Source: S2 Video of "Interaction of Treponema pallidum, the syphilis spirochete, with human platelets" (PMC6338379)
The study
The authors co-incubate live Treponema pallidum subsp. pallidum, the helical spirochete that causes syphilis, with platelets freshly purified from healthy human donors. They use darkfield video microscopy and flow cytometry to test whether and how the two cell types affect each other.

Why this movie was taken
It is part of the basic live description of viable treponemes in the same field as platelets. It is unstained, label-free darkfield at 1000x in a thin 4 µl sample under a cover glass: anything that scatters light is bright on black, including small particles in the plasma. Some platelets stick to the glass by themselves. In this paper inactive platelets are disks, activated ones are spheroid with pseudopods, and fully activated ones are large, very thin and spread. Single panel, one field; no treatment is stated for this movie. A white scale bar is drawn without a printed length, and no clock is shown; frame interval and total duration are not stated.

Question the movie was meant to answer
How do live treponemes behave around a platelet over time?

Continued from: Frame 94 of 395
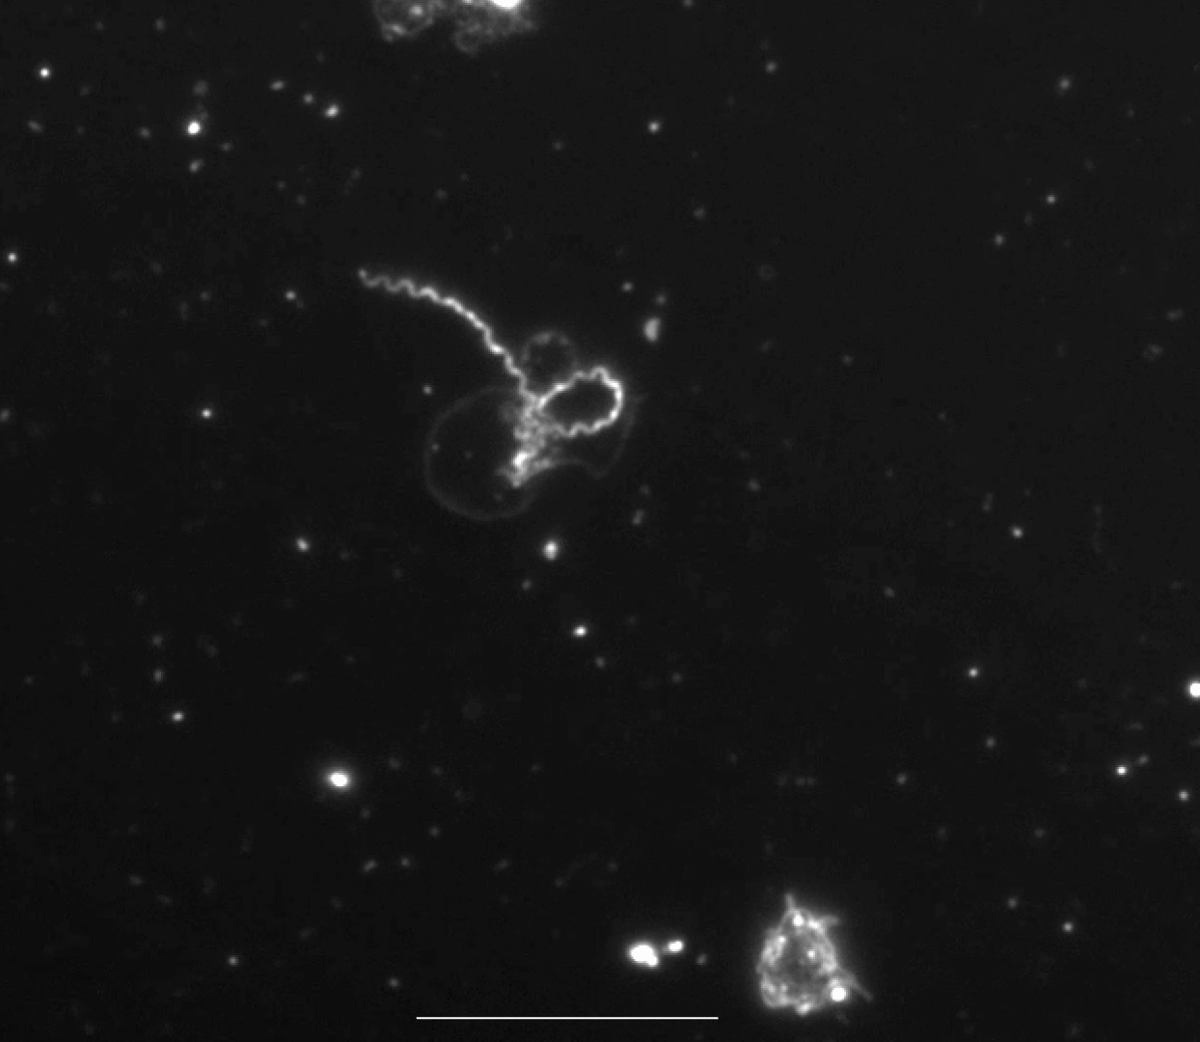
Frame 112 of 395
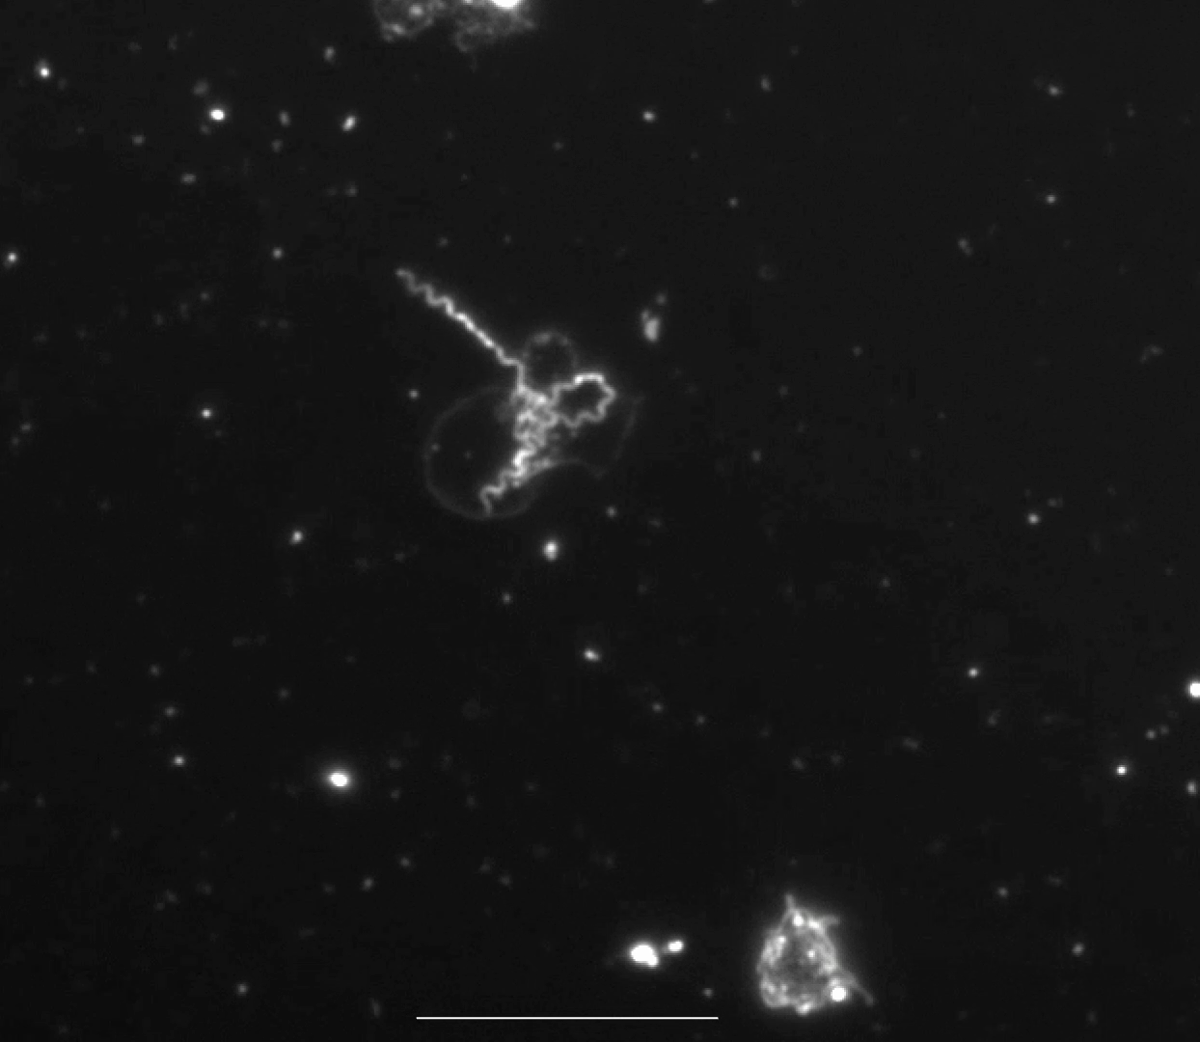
The treponeme is now moving lengthwise across the platelet, feeding its body through the crossings rather than only flexing in place. Its free arm loses a little under a fifth of its reach and straightens, and the larger loop shrinks, mostly after frame 100. Meanwhile a wavy end pushes out of the far side of the tangle from about frame 97 and reaches the lamella's edge by about frame 109. The arm, the gap across the tangle and the new end together keep the same length to within about 2% from frame 97, so shortening on one side is matched by growth on the other, which favours sliding over tilting of the arm. The bright patch that appeared at frame 80 was therefore probably this end gathering there, though a second cell remains possible.

Periplasmic flagella are probably driving the waves, with adhesive contacts that slip and re-form giving the body something to push against. The arm still kinks beside the rounded compartment, so its path there seems constrained. The lamella keeps its outline as the end crosses it, so the treponeme is apparently creeping along the platelet without visibly deforming it.

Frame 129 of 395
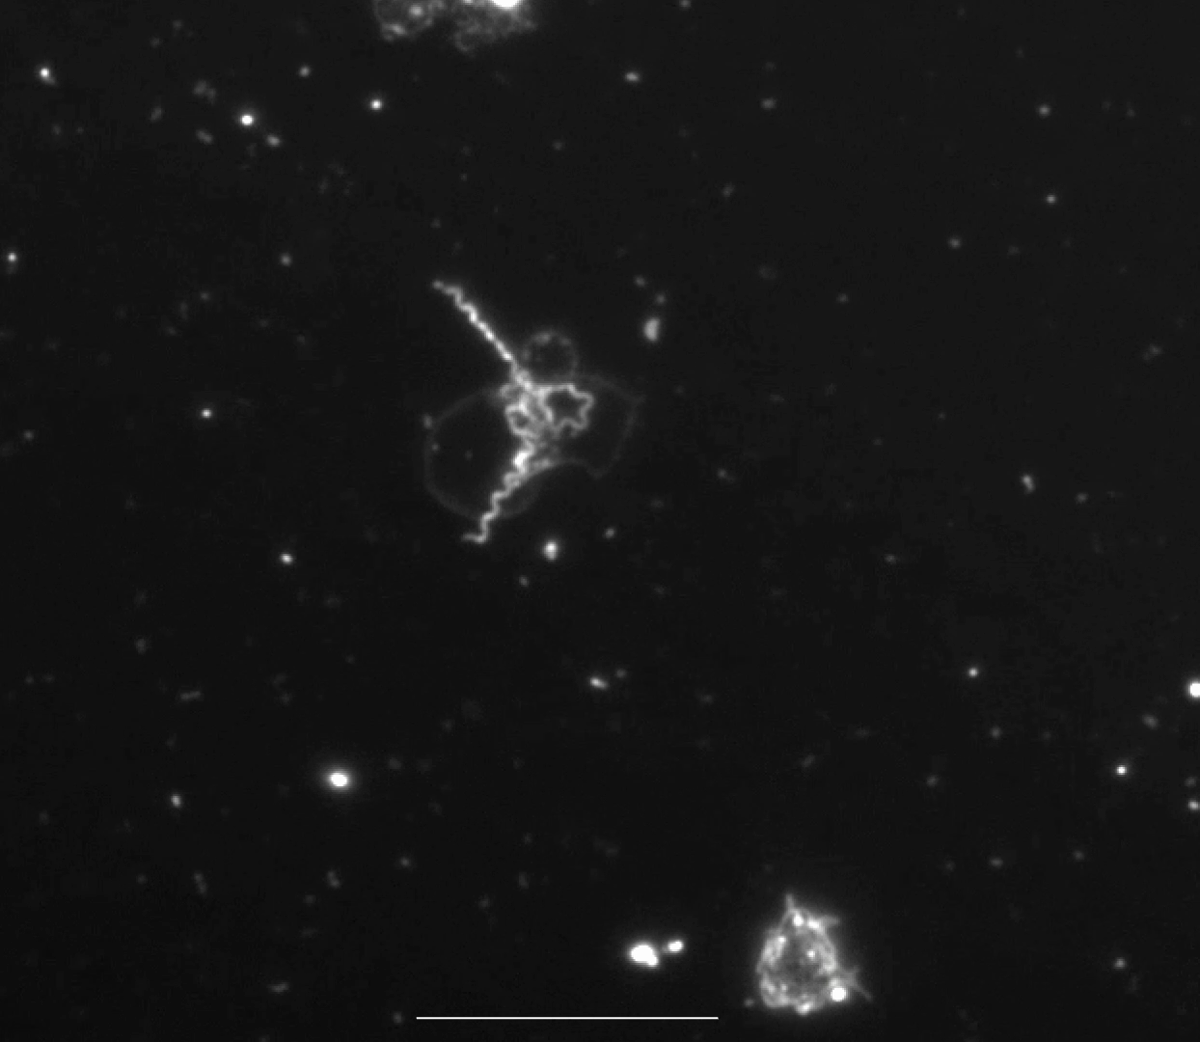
The treponeme keeps threading lengthwise through its tangle, and its leading end now crosses the lamella's edge and reaches past the platelet. This end clears the margin around frames 118–121 and continues outward, while the opposite arm loses about another fifth of its reach. The gain and loss are similar, which strengthens the sliding interpretation, although a second cell is still not excluded.

The larger loop also draws in and becomes more angular, while a small loop opens again among the crossings by frame 129. Body length is probably being redistributed through the tangle as well as moved across it. The trailing arm now runs nearly straight into the crossings, so the kink beside the rounded compartment has eased; that constraint was temporary.

Both ends change shape as they move, consistent with periplasmic flagellar torque driving a body whose contacts can slip. The middle remains held, so reaching past the edge is not detachment. The lamella's margin is not visibly dragged outward.

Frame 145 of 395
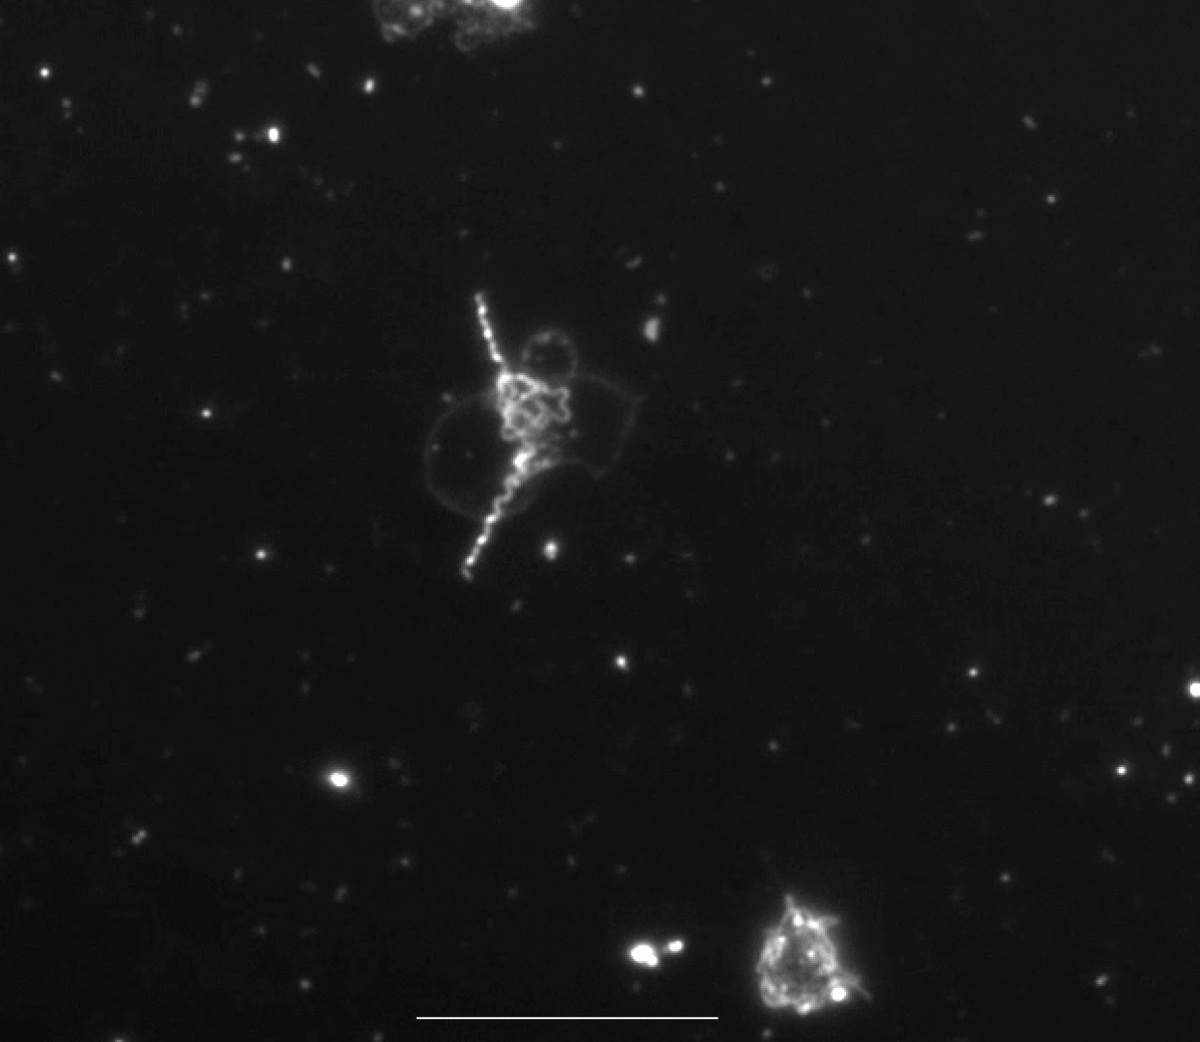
The treponeme keeps sliding through the crossings, and both ends now move in step. Each changes little in length through frame 134. The trailing arm then shortens, by about a quarter overall, while the leading end extends beyond the platelet by almost exactly the same distance. This shared timing strengthens the case for one continuous body, though the tangle still hides the connection. The larger loop collapses inward over the smaller one, yet the two ends exchange equal lengths, so its slack is going into neither arm. The loops may therefore be a part that does not take part in the sliding, or a second cell.

The trailing arm shows open waves at frames 132–134, then becomes beaded and pivots toward the rounded compartment. The leading end loses its hooked tip and also turns beaded. Having both ends nearly edge-on by frame 145 fits a flat-wave body rolling under periplasmic flagellar torque as it advances, with slipping contacts providing traction.

The middle still stays on the platelet, so this is movement across it without release. The lamella and compartment keep their outlines, showing no visible response.

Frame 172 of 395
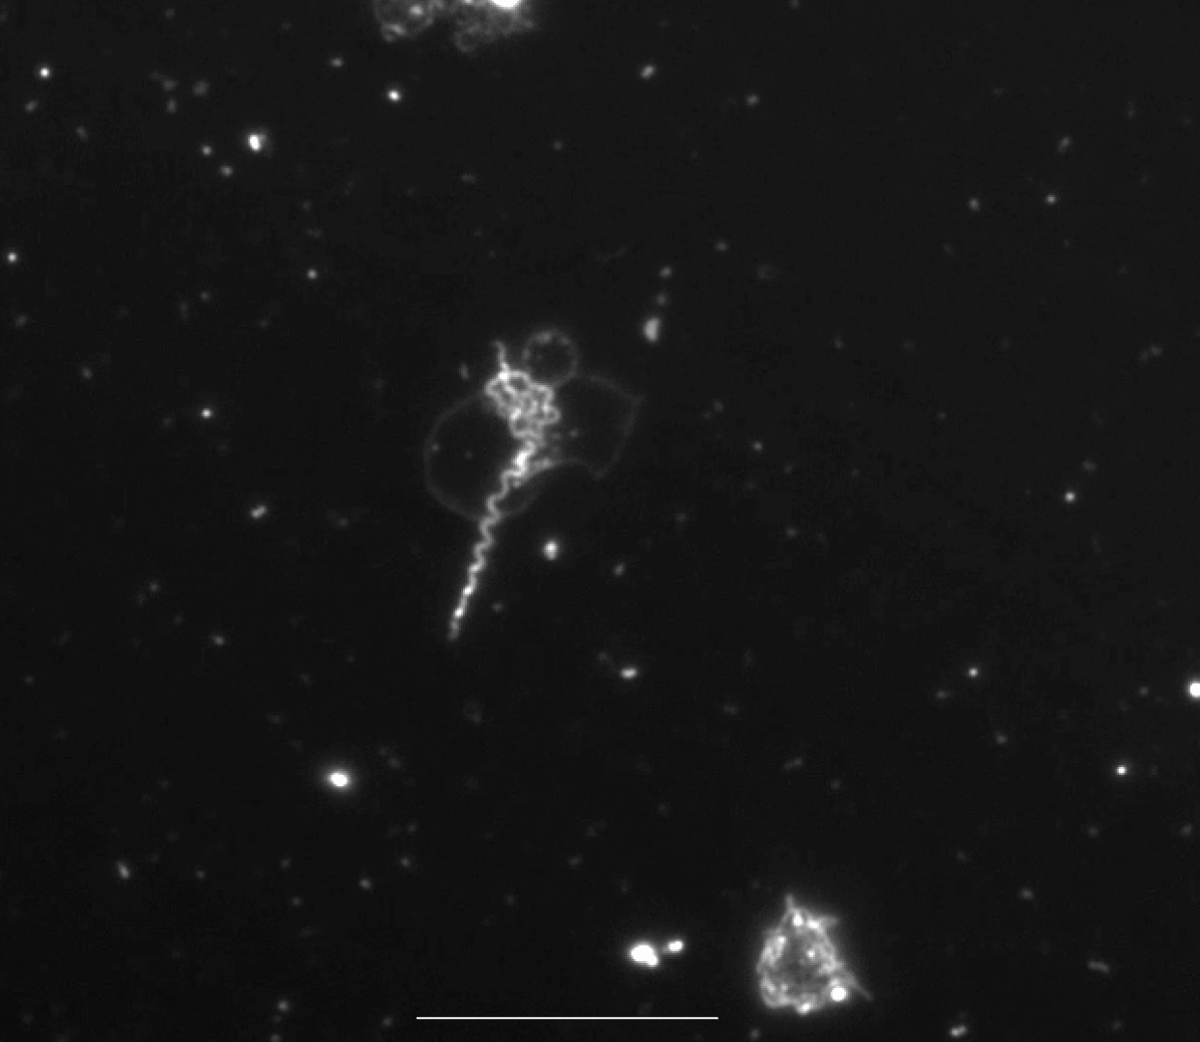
One treponeme is steadily sliding lengthwise across the platelet, from the trailing side of the tangle to the leading side. The trailing arm loses more than half its remaining length, leaving a short, wavy stub beside the rounded compartment. Over the same frames the leading arm grows by almost half, well past the lamella's edge. The two arms plus the straight gap between them have kept one length, to within about 2%, since frame 97, as expected if a single body of fixed length runs nearly straight under the tangle. The loops shrank and rearranged over that time without adding to this length, so they probably belong to a second treponeme, although the overlap hides the crossing itself. Contacts on the platelet, or the other body's loops, may guide the sliding cell while periplasmic flagellar torque drives it.

The loops narrow and shift toward the trailing arm's entry without coming undone. The leading arm, beaded at first, now shows open waves along its inner part, as expected if a flat-wave body keeps rolling while it advances.

The sliding cell still crosses the platelet, whose lamella is neither dragged nor retracted.

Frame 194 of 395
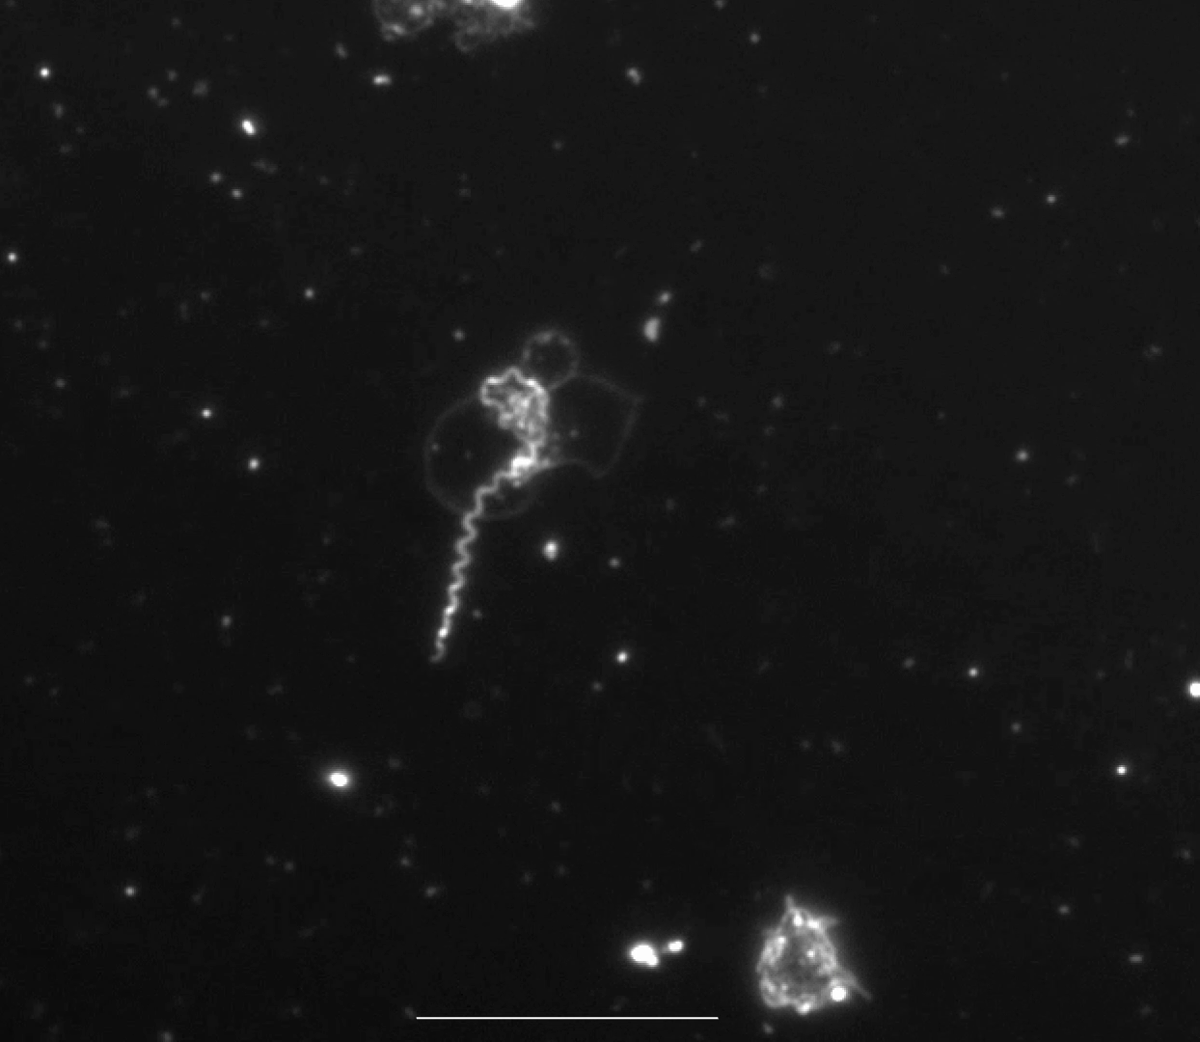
The sliding treponeme draws its trailing end completely into the tangle, leaving only its leading arm free beyond the platelet. The short stub beside the rounded compartment curls by frame 176 and can no longer be told apart from the loops by about frame 181. The leading arm lengthens by about a seventh, much less than over the previous interval, but roughly matching the lost stub. That again fits one body sliding past the loops, although the end could instead be folded or tilted out of view.

If the body keeps the length it has shown since frame 97, about a quarter to a third of it still lies hidden across the tangle, so the arm can go on advancing without taking any length from the loops. The loops meanwhile rearrange on their own, opening into a rounder outline by frame 194 without unravelling, as a separate, active treponeme would. The leading arm keeps its waves and bends sharply where it leaves the bright central patch, as expected if periplasmic flagellar torque is working against a contact there. The platelet's lamella and rounded compartment remain unchanged.

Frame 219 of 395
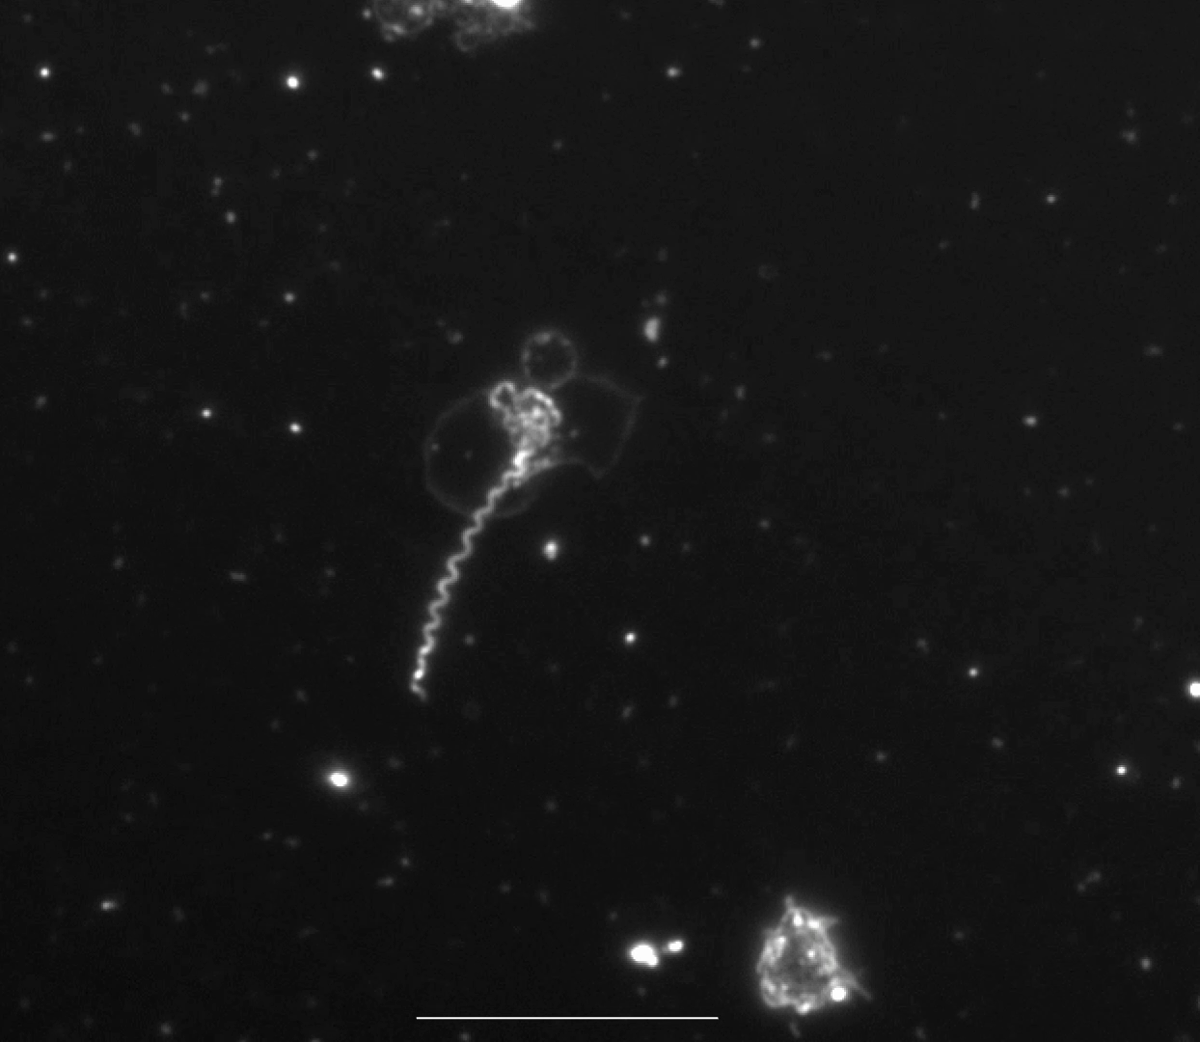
The sliding treponeme keeps pulling its hidden rear across the platelet. Its leading arm lengthens gradually by a little under a fifth. Judged against the body length it kept while both ends were visible, only about a sixth of the cell should now remain under the tangle, so this gain needs no length from the loops.

Meanwhile the tangle gets smaller: the rounder outline seen at frame 194 divides into two lobes by about frame 207, and by frame 219 a small ring remains beside a compact knot drawn closer to the arm's exit. Removal of the passing body would thin the tangle, and the remaining loops, probably a second treponeme, are visibly reshaping as well; the overlap does not let the two effects be separated.

The sharp bend at the exit eases by about frame 202, so straightening supplies part of the extra reach. This probably means that the contact there lets the body slide and pivot while still guiding it. Open waves persist along much of the arm, consistent with continued periplasmic flagellar drive. The treponeme has not detached, and the platelet's lamella and rounded compartment show no response.

